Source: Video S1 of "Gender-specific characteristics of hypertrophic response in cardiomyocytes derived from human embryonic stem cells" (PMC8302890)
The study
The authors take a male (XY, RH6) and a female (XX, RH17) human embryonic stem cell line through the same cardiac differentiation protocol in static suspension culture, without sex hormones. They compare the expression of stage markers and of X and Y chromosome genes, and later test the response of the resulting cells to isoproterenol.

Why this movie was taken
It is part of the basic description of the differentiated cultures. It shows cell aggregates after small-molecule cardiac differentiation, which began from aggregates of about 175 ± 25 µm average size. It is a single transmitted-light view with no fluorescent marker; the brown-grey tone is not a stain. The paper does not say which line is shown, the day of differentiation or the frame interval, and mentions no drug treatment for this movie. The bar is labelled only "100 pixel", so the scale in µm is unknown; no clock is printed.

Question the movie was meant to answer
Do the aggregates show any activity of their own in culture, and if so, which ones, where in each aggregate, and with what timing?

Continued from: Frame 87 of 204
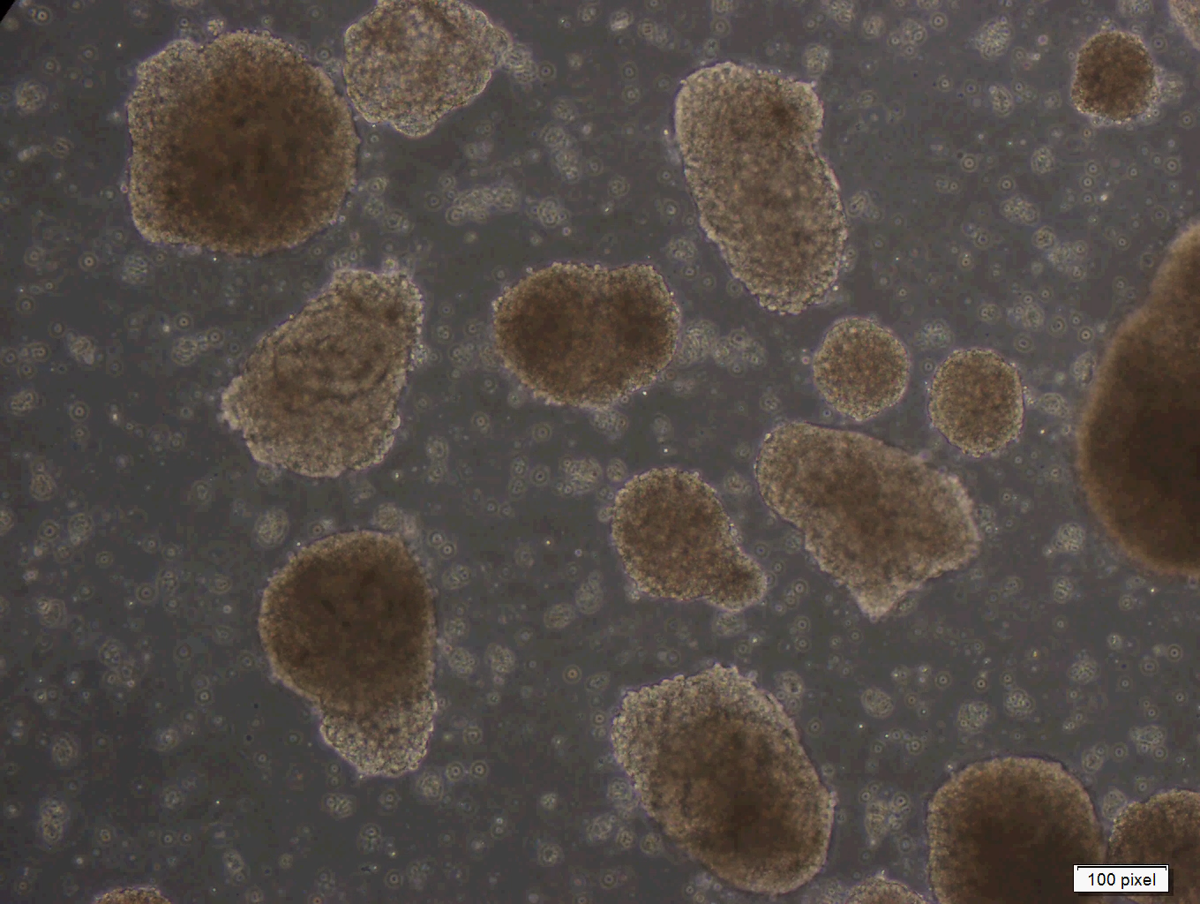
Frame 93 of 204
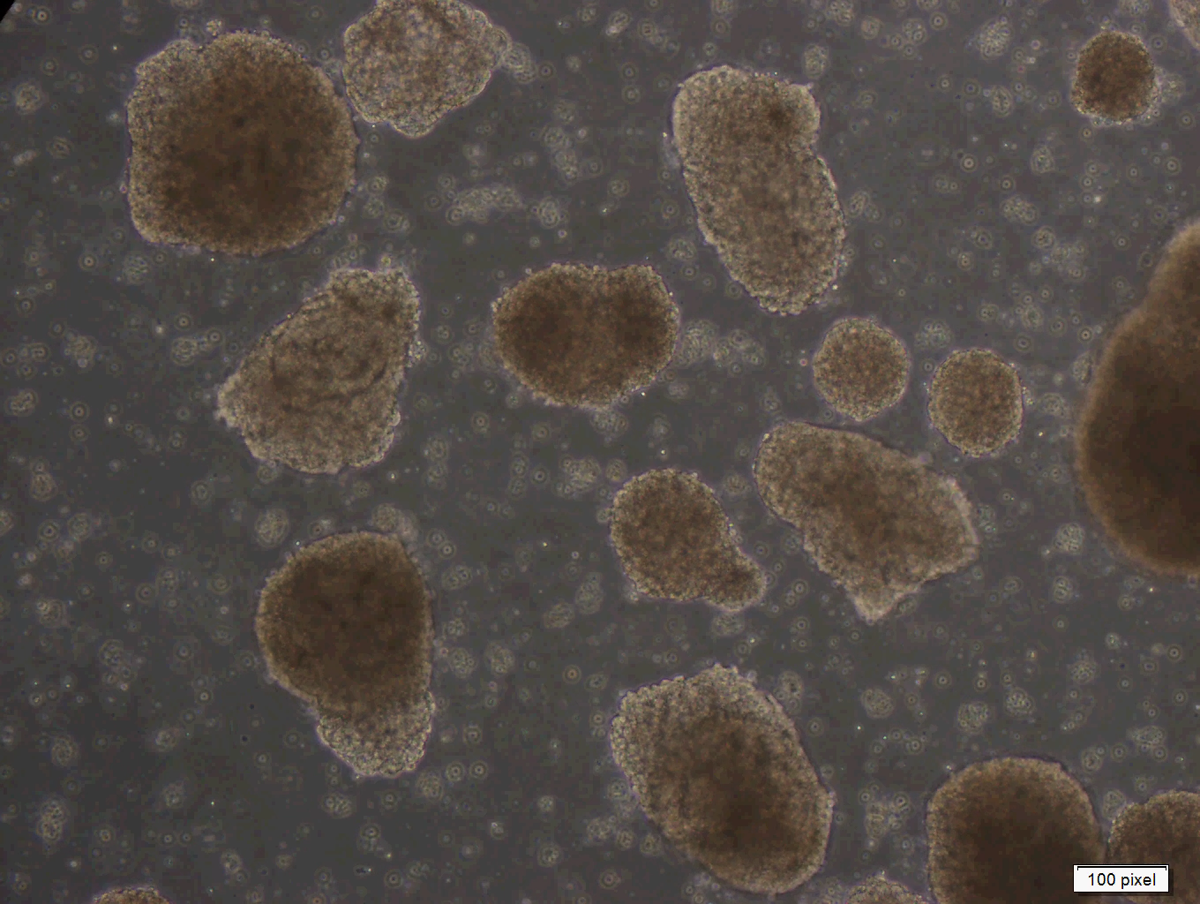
The folded aggregate relaxes from the contracted state of frame 87. Its tapered corner extends outward, the bulging lower margin draws back up and the folds lose their tight look, mostly around frames 88 to 90, with little change after that. The cardiomyocytes have probably cleared their calcium, letting the elastic layers recoil to the resting shape they have reached before.

The angular aggregate finishes its own relaxation by about frame 89, then contracts again near 91. Its pointed corner is thrust outward and away from the broad flank and is still largely out at 93, while the folded aggregate rests. The two are therefore in opposite phases here.

The elongated aggregate relaxes from its beat at 87: its upper end settles back toward the lower end as the body returns to its resting length, which had grown by roughly 1% during the beat. Its muscle probably shortens across the body or through its depth, so the long axis stretches when it fires. The dense aggregate with the pale lobe fires again near 93. The knobbed aggregate and the spheres only rock.

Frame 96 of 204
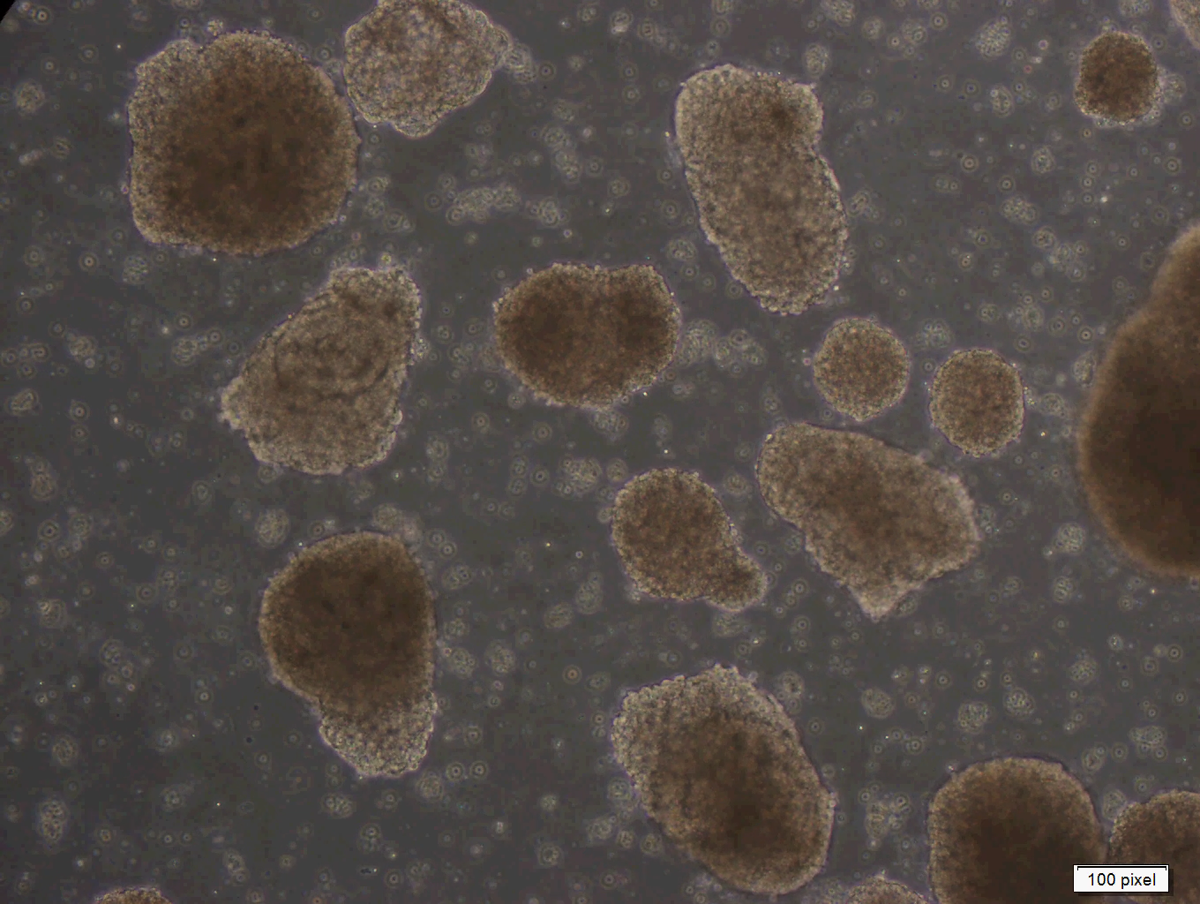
The folded aggregate starts another contraction at frame 96, after about six frames at rest. Its lower margin begins to bulge and its folds look more distinct, while its tapered corner has barely moved, so this is the opening of the stroke. Calcium is probably rising in the coupled cardiomyocytes, with tension reaching the tissue before the outline deforms fully.

The angular aggregate does the opposite. Its pointed corner swings back toward the broad flank and is at rest by about frame 95, completing the relaxation of its beat at 91. As the folded tissue begins to tighten, the angular tissue has just let go, which again fits separate pacemakers.

Two others also fire. The oval aggregate with the pale end contracts at frame 95, its dense body shifting within the outline, and the elongated one begins to extend at 96. The dense aggregate with the pale lobe relaxes from its beat near 93. The knobbed aggregate and spheres show only shared rocking.

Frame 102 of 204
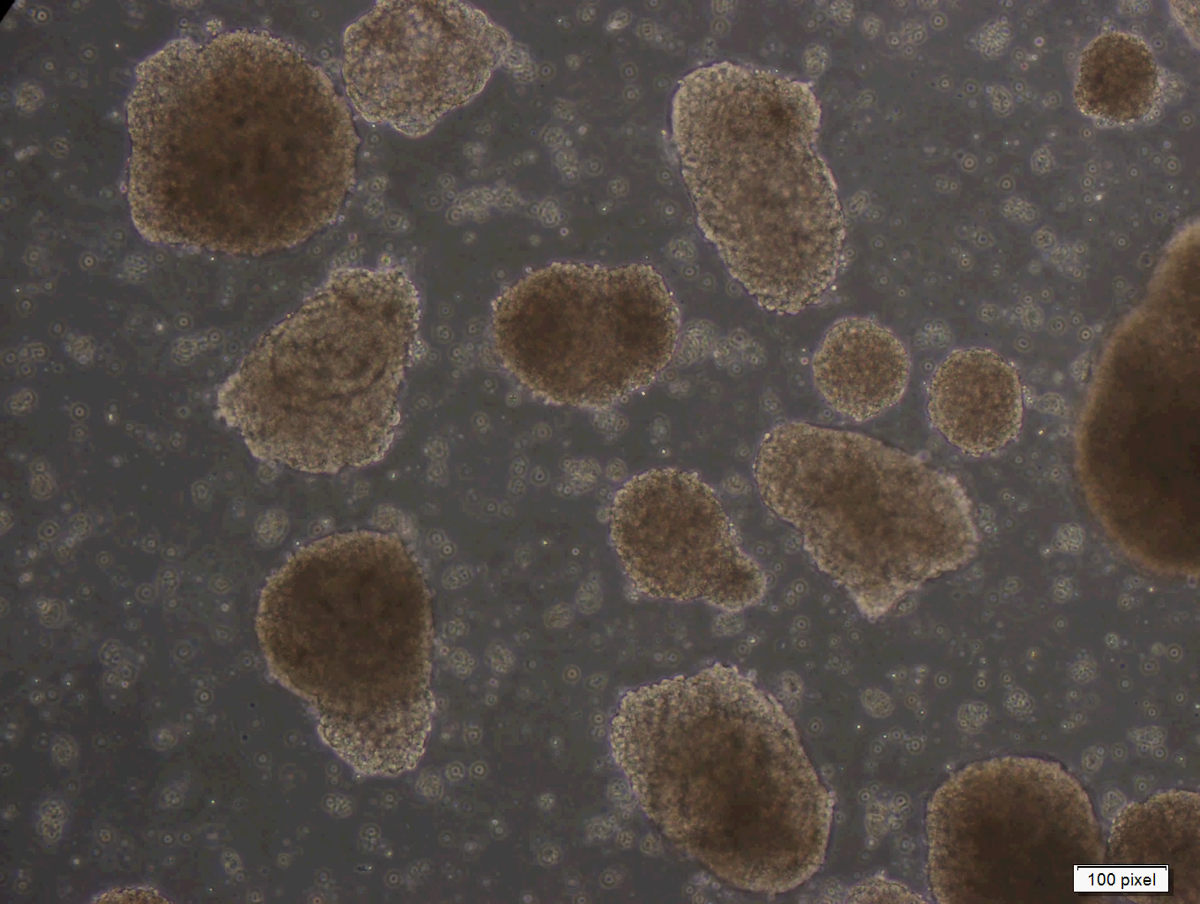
The folded aggregate completes a full beat. The tightening that opened at frame 96 reaches full depth at 97, with the tapered corner in and the lower margin bulging as far as in earlier beats. It is still mostly contracted at 98 and eases back to rest by about 101. The coupled cardiomyocytes therefore fired normally, and by 102 their calcium has probably been cleared.

The angular aggregate beats too. Its pointed corner is thrust outward near 99 and 100 and settles back by 102, about two frames behind the folded one.

The elongated aggregate fires twice in quick succession, near 97 and 101, and is extended at frame 102. A gap of only 4 frames, after gaps nearer 10, means its beats come in long and short steps with little between. Perhaps its pacemaker fires steadily and some impulses fail to spread, though a bursting pacemaker could do the same. The dense aggregate with the pale lobe fires near 100, and the oval one has relaxed. The knobbed aggregate and the spheres only rock.

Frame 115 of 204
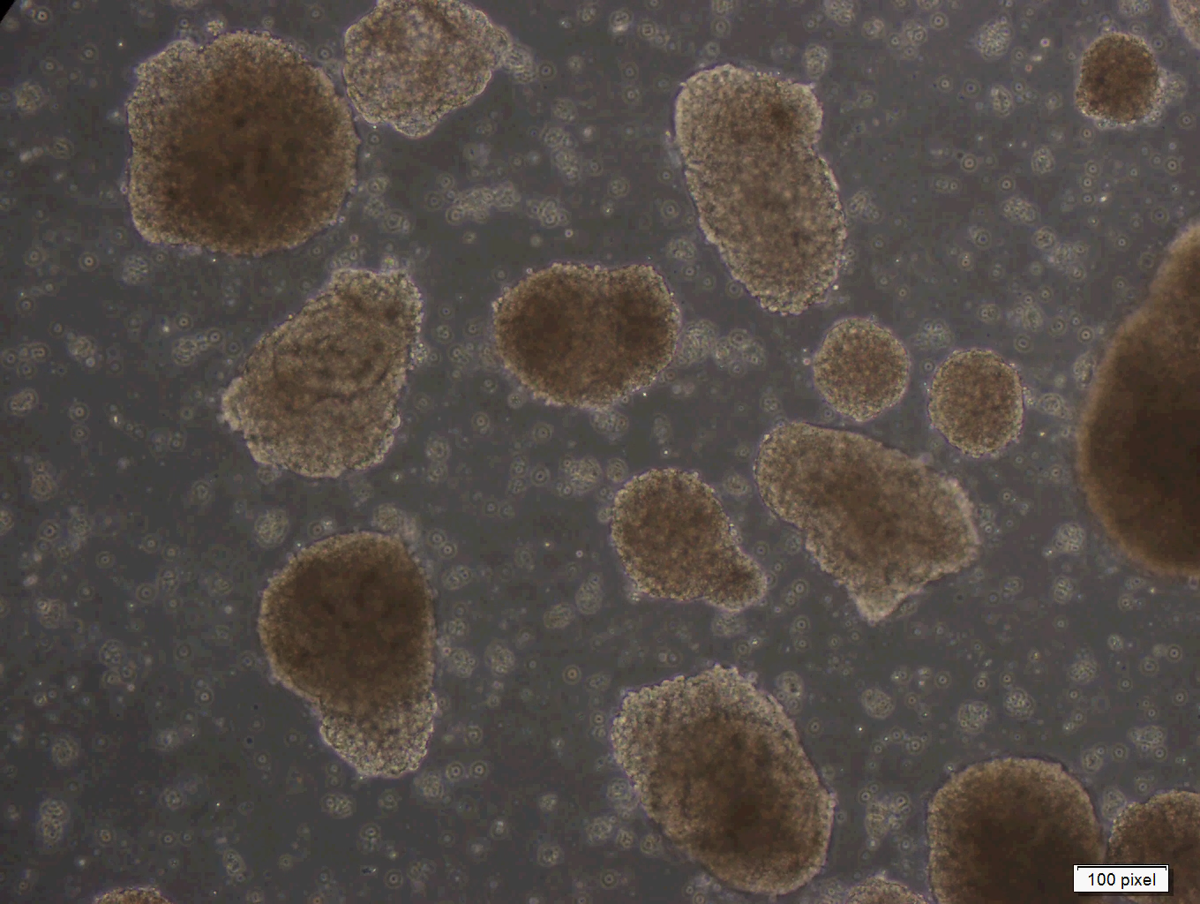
The folded aggregate beats twice more. It contracts to full depth near frame 105, is back at rest by about 110, holds its relaxed shape to 114, then contracts within one frame at 115: the tapered corner draws in, the lower margin bulges and the folds tighten. Both shortenings are equally deep. Rest followed by fast tightening is what slow pacemaker depolarisation, then calcium release across coupled cardiomyocytes, would give.

The angular aggregate also beats twice, near 106 and 114, its pointed corner thrust outward. Its second beat comes one frame before the folded aggregate's, whereas its first came one frame after, so the coincidence is close but neither leads. Two similar independent rates will drift into phase like this from time to time.

The oval aggregate contracts near 104 and 113, the elongated one extends near 111, and the dense aggregate with the pale lobe flexes near 107 and 114. The spheres and the knobbed aggregate hold their shape.

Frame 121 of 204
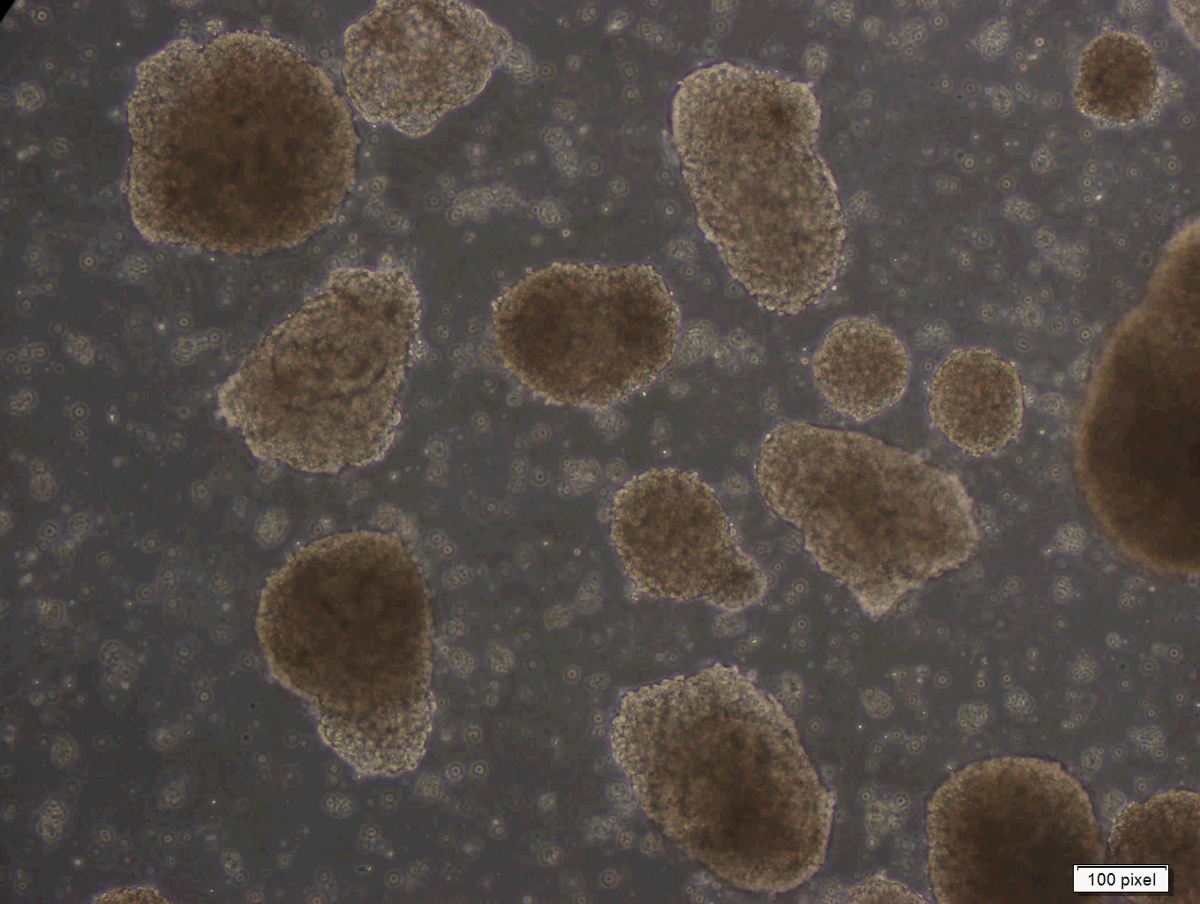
The folded aggregate relaxes, completing the beat that had just begun at frame 115. It stays contracted for about two frames, then its tapered corner moves outward, its bulging lower margin rises and its folds loosen, most of the way back by about 118 and at rest by 120. The cardiomyocytes are probably returning calcium to their stores, so cross-bridges release and the stretched layers recoil to a shape they have reached many times.

The angular aggregate relaxes alongside it. Its pointed corner settles back toward the broad flank and inward, reaching rest by about 118. The two are in phase for this beat only because they fired a frame apart; earlier beats have set them apart by several frames, so this does not show coupling.

The elongated aggregate fires near frame 120, its upper end extending away from its lower end, and the dense aggregate with the pale lobe flexes at the same time. The oval one rests. The spheres keep their shape.

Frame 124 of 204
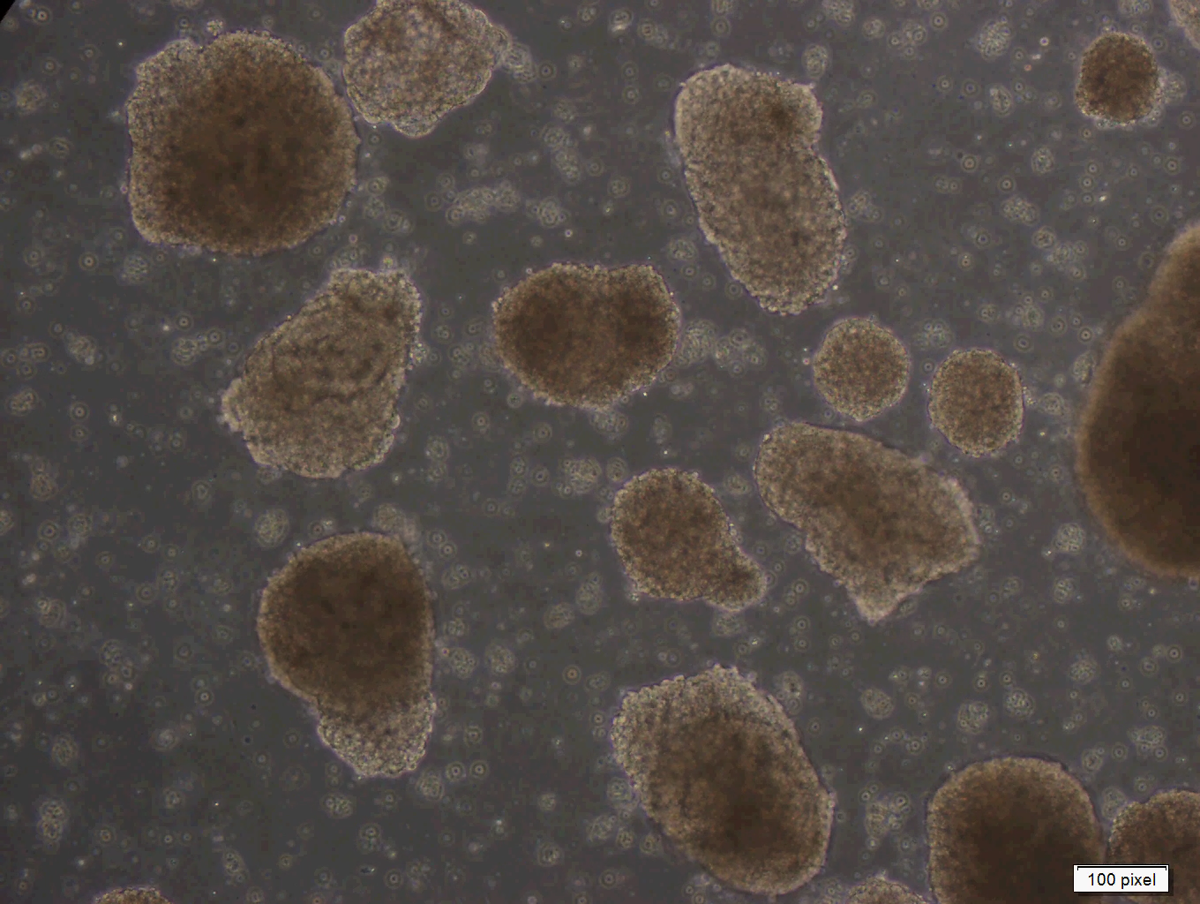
The folded and angular aggregates fire almost together. The folded one stays close to its relaxed shape until about frame 123; then, mostly within one frame, its lower margin bulges outward, its tapered corner draws inward and its folds sharpen. A fresh round of calcium release in the coupled cardiomyocytes is the likely cause. The angular one contracts a frame earlier, at 123, its pointed corner thrust outward and away from the broad flank with the notch beside it opening.

The large oval aggregate also fires at 123. Three tissues contracting within a frame of each other might suggest a common trigger, but they share no contact and have been out of step for most of their earlier beats, so independent rhythms of similar rate coinciding is the better reading.

The elongated aggregate meanwhile does the opposite: it relaxes from its beat at 120, its upper end settling back toward the lower one. The dense aggregate with the pale lobe has just relaxed, and the spheres keep their shape.

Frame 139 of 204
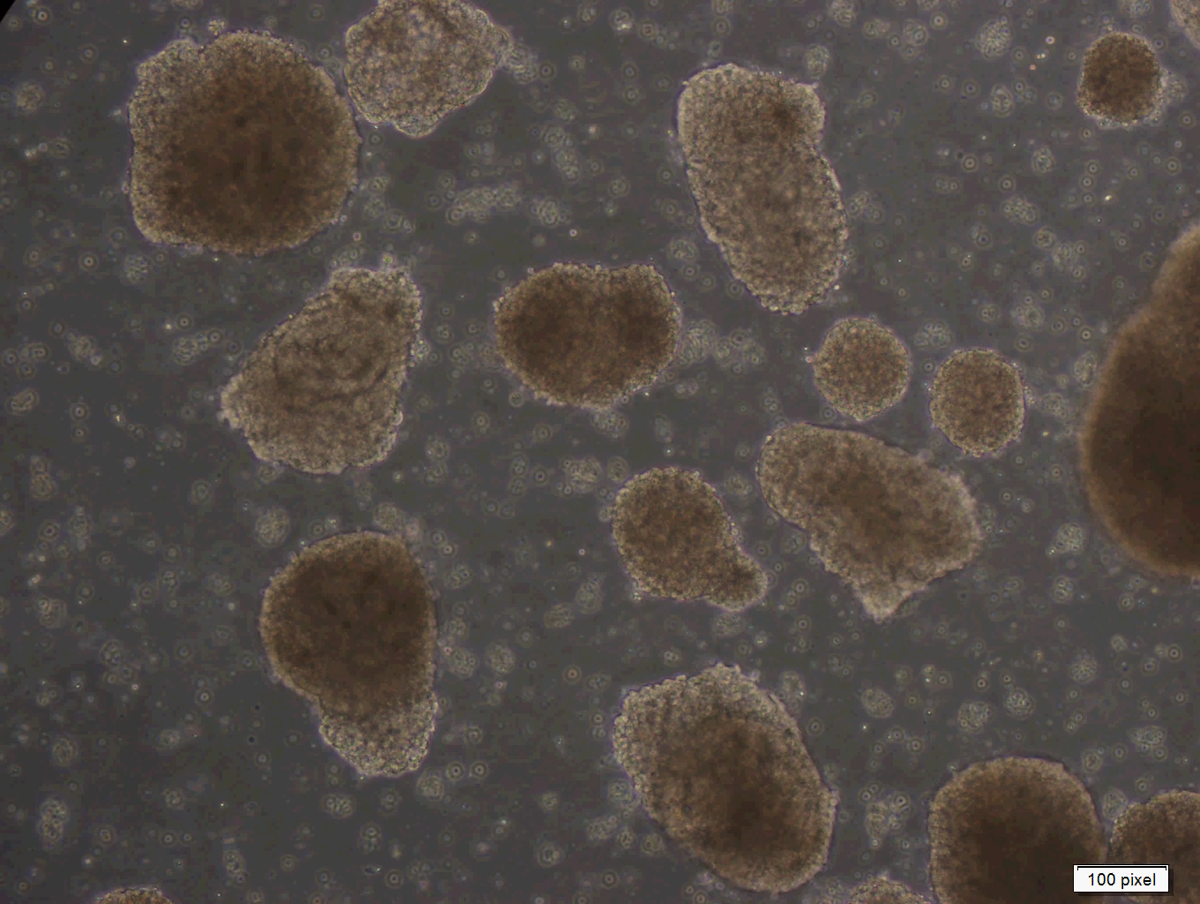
The folded and angular aggregates each complete another beat and then part company. The folded one is at rest by about frame 128, contracts fully at 134 to 135, and is relaxed again by 138, its tapered corner out and its lower margin raised. The angular one relaxes by about 128, contracts at 132, two frames ahead of the folded one, rests by 136, and at 139 begins a further stroke while the folded aggregate stays at rest. One tissue is thus probably releasing calcium while the other has cleared it, which shared rocking of the dish would not readily produce.

Almost all the loosely resting aggregates also lurch the same way at frame 139, while settled cells stay put. That brief jolt is mechanical and adds to the angular tip's movement, but its corner also deforms relative to its own body.

The oval aggregate contracts near 132, the elongated one near 130 and 134, and the dense aggregate with the pale lobe near 127 and 134. The spheres and the knobbed aggregate keep their shapes.

